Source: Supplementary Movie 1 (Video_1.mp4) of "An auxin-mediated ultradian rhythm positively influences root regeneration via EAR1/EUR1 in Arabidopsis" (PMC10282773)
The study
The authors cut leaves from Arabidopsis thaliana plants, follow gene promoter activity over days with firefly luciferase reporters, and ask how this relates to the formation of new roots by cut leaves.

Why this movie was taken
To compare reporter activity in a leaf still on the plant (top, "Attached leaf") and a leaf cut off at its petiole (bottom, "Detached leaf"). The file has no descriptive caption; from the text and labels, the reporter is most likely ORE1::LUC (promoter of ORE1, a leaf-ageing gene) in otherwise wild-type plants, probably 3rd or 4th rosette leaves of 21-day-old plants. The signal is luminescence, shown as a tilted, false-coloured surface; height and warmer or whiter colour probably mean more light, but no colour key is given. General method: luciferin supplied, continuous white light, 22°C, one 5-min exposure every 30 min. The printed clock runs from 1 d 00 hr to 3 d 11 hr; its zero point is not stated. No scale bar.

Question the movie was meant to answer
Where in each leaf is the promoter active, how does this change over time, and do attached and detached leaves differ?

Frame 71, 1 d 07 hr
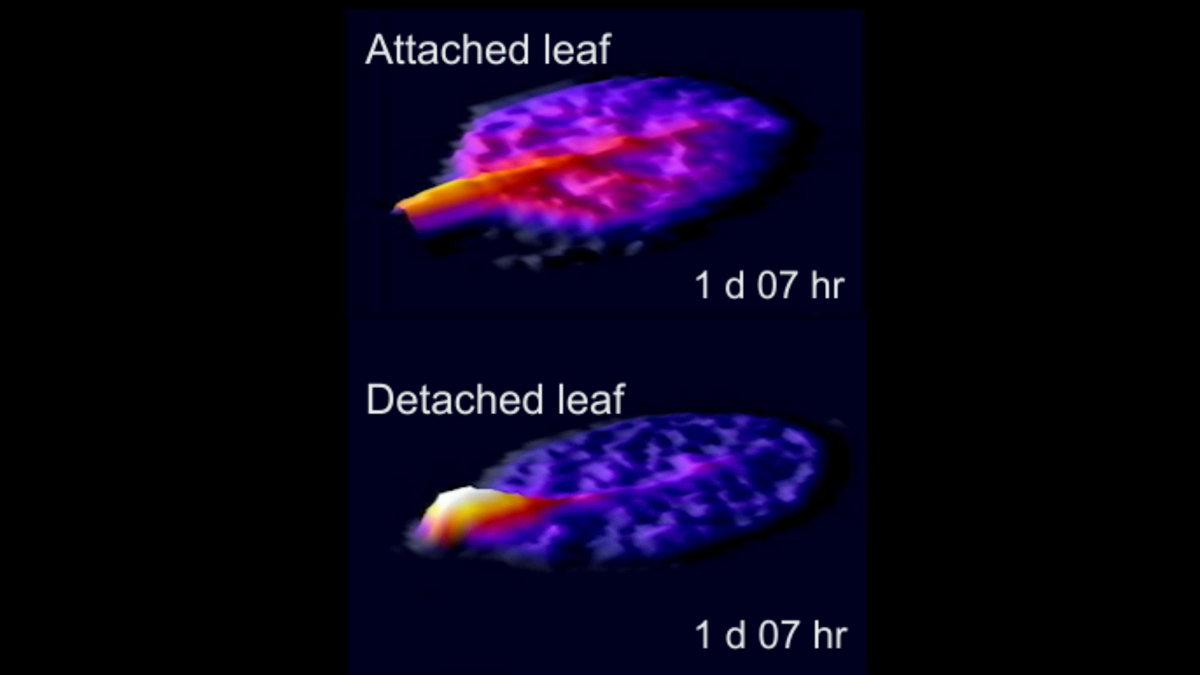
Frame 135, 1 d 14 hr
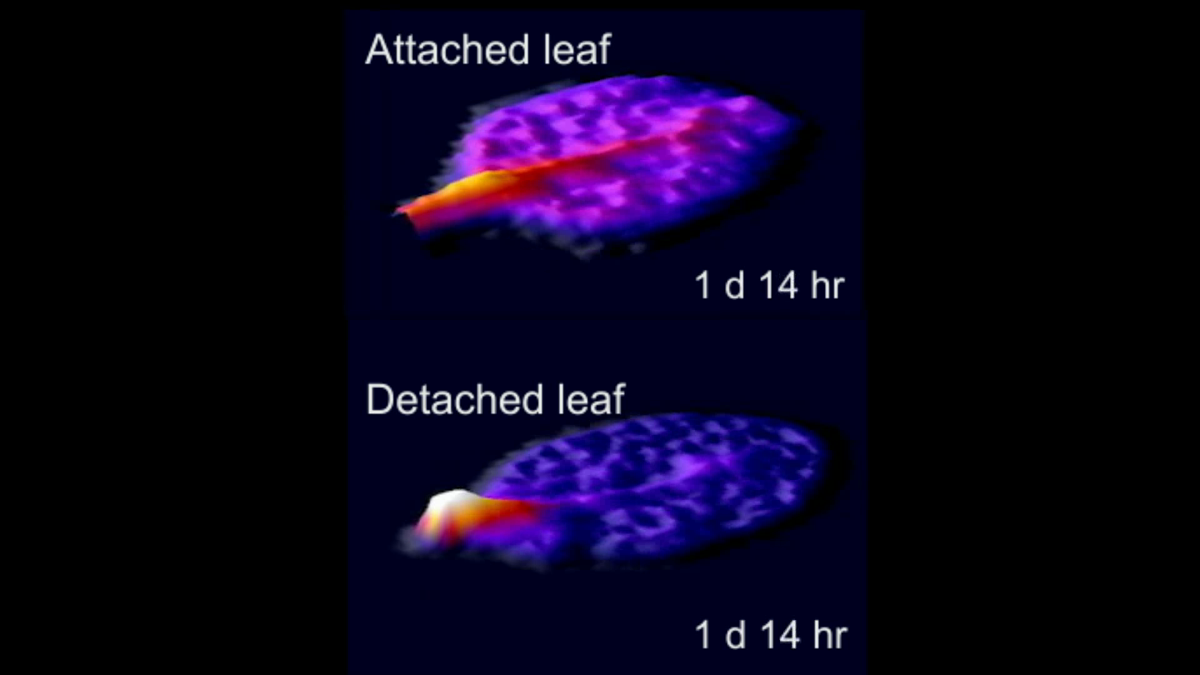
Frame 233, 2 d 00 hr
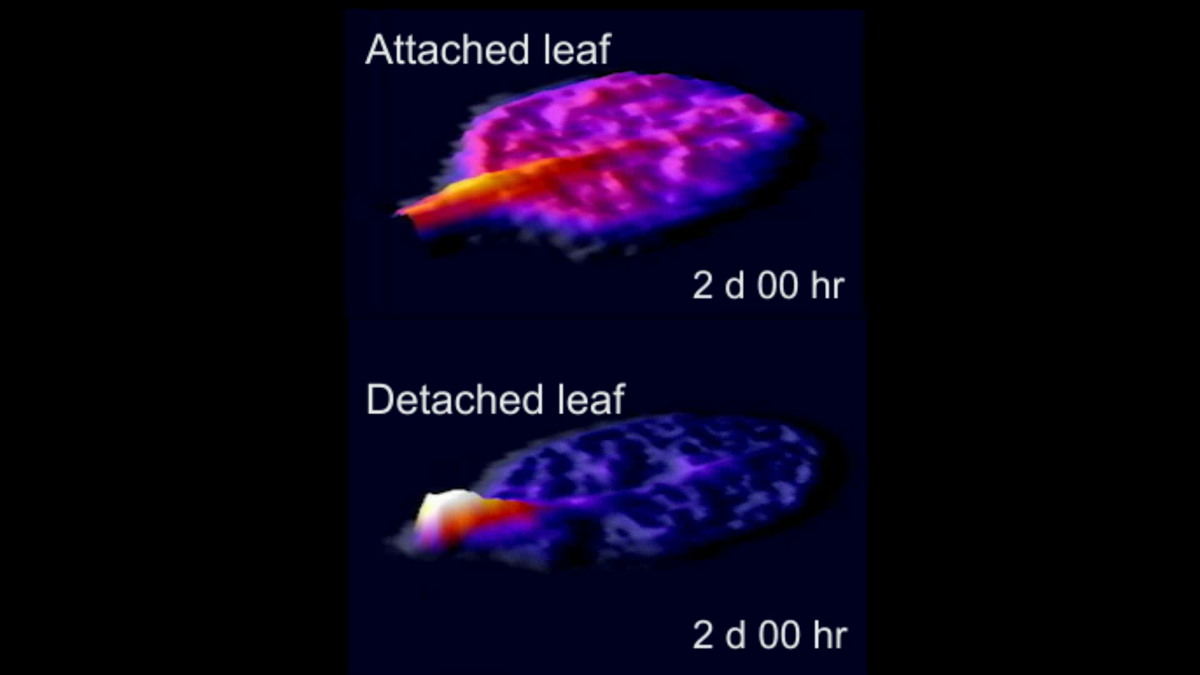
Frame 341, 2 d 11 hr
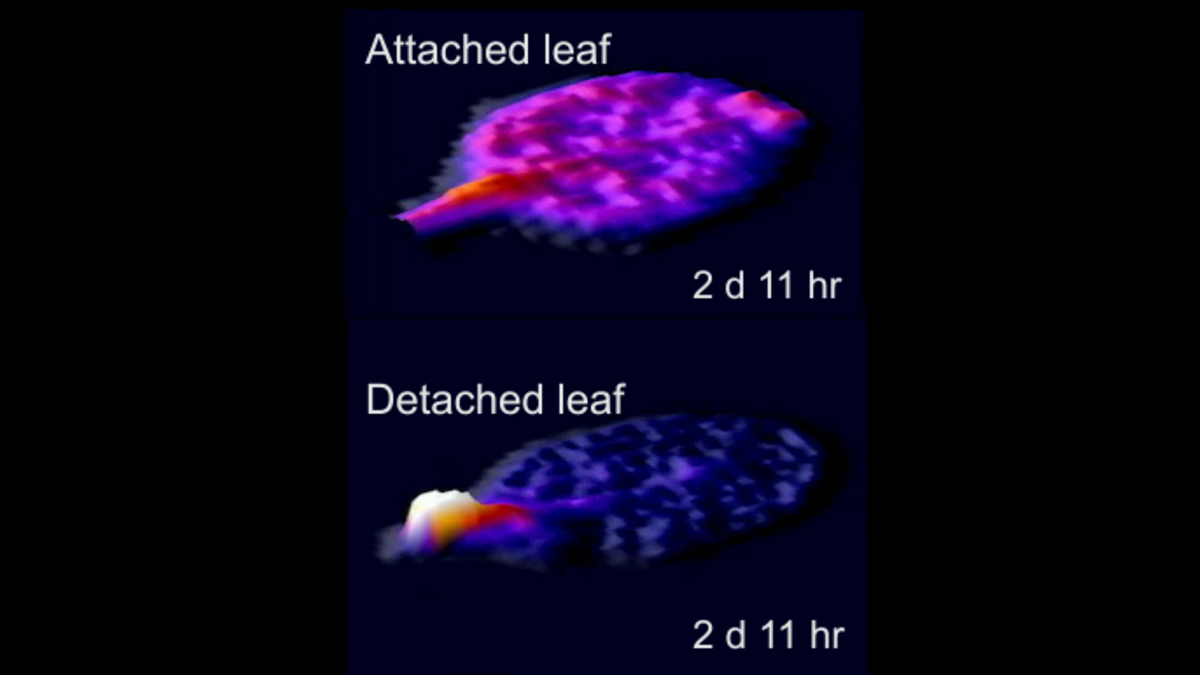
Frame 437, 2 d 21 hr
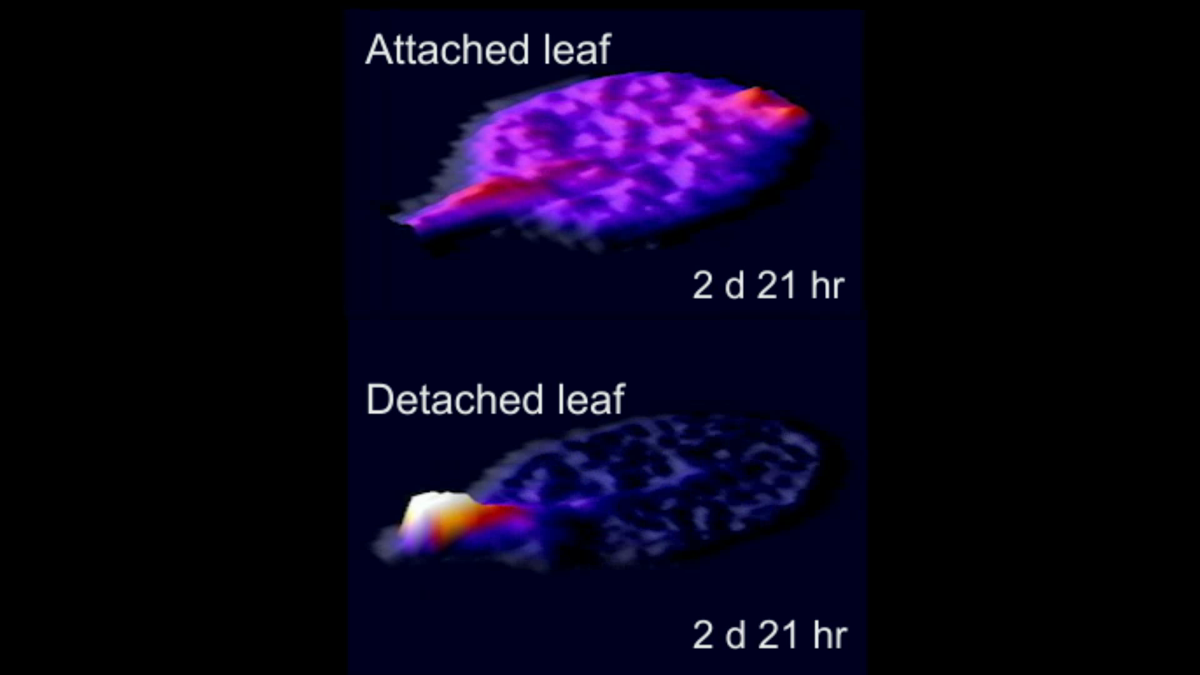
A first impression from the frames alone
Activity may move toward the cut in steps timed by the shoulder rhythm. Seen: in the kymograph through the cut-facing flank, the edge does not rise smoothly. It changes near frame 181, swells near frames 226-232 and again near 272, dips near 285-298, then climbs abruptly from about frame 307 and stays at the display ceiling. Inference: these steps are roughly one shoulder cycle apart, so each cycle may push the active zone further until one push becomes permanent, like a ratchet or threshold switch. The notes treated the outward gain and the rhythm as separate. Small cyclic bending of the petiole could give the same trace.

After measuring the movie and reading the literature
Glow edge near leaf cut advances unevenly
In one cut leaf the glowing zone spread unevenly toward the cut, with small outward swells that came a little before the leaf's own light pulse in 5 of 6 mid-movie cycles but only 6 of 11 overall, so a pulse-by-pulse ratchet is not shown and petiole movement is not excluded.

Two tests that the lead needs cannot be run: the movie has no bright-field landmark with which to remove petiole movement, and there is no second leaf. What follows concerns one leaf.

When an Arabidopsis leaf is cut, its ORE1 reporter gathers in the petiole stump and pulses every few hours, as the paper reports. The lead proposed that the active zone creeps toward the cut in steps set by those pulses.

The creeping is seen. The cut-facing edge moves out quickly in the first 100 frames, rests, moves again by about 18 pixels between frames 180 and 350, then stays put. The second move is uneven, with swells near 187, 228, 272, 311 and 343 and a retreat near 285-298. The abrupt climb at frame 307 is largely the steep edge crossing the sampled column; neighbouring columns saturate at other times.

The link to the rhythm is weaker. An edge swell comes 9-17 frames before the shoulder peak in 5 of 6 cycles peaking between frames 159 and 368, but in 6 of 11 over the whole rhythm, and in 4 of 6 at most other heights. The window correlation is r=0.73 with a 15-frame lead. Its p value is 0.03 against phase-randomised noise, 0.47 at a lower row and 0.09-0.17 against a reversed shoulder. Forward motion as a whole is not phase-locked, p 0.31-0.40. The petiole just behind the tip is in phase with the shoulder (r=0.93), so the measurement can find a locked rhythm where there is one.

A ratchet is not supported. Gain per cycle ranges from -0.15 to 7.3 pixels, the largest push comes at another phase, and pulses continue after frame 360 without advance.

I first blamed in-phase brightness and coarse camera pixels for the steps. A simulation of that gave no lead: 0 of 78 runs matched. Within that simple model it does not explain the timing. Three readings remain close: slow gain with partly chance timing (35%), rhythmic petiole movement (30%) and a real phase lead at the cut (25%). Cause is untested.

The figures that show the luminescence experiment were viewed. They give traces, and one cycle of images in which the petiole end hardly moves; none gives edge position or phase by place. The nearest work opened shows auxin response gathering near the wound without rhythm and root pulses that become permanent sites. Raw images from many leaves, registered to bright field, would decide.

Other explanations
(1) Petiole sway or lengthening tied to the rhythm, about 30%. The needed test, registration on bright-field landmarks, cannot be run. For: a lead of about a third of a cycle is easy for movement to give. Against: the dim foot of the petiole does not share the lead (best |r| about 0.5 at a different lag); tip and lower-rim contours follow brightness in phase, as threshold breathing would, so they settle nothing. (2) Cut-end cells run the rhythm ahead of the shoulder, about 25%. For: 5 of 6 mid-movie cycles; tip brightness r=0.74, lag -13; simulation excludes simple in-phase brightness in its model. Against: 6 of 11 overall, tip p=0.08 in the window, outermost tip r only 0.33, low coherence, lead absent at 368-438 at y=502. (3) True ratchet or threshold switch, about 5%. For: fast advances at 180-181, 221, 264-267, 307, just after shoulder troughs. Against: quiet cycles, retreat at 285-298, largest push at 336-338 at another phase, no advance after 360. Remaining 5%: rendering faults, such as the unexplained shoulder jump at frame 269.

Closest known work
Nearest opened: PMC10282773 (source): same reporter, rhythm and place; left as new is only the uneven edge advance and the possible lead at the cut, in one leaf. PMC5301932 (opened in passages): DR5::GUS gathers in vasculature near the wound from 12 h to 2 d; the same gradual concentration, another reporter, fixed times, no rhythm. PMC9161171 (opened in passages, review): root-clock DR5 pulses every 4-6 h leave permanent prebranch sites; similar idea, different organ. PMC5988422 (title and abstract only): spatial waves of the circadian clock in Arabidopsis, 24-h rhythm.

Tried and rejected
Ratchet. In-phase brightness on a coarse grid as the cause of the lead: not reproduced, 0 of 78 simulated runs. Grid pitch by autocorrelation: none found. Landmark registration: available contours breathe with brightness, upper rim unusable. Splices: frames 1-2 match each other and frames 1-4 show the end state; no other duplicates. Attached leaf not usable as a control for a cut edge.

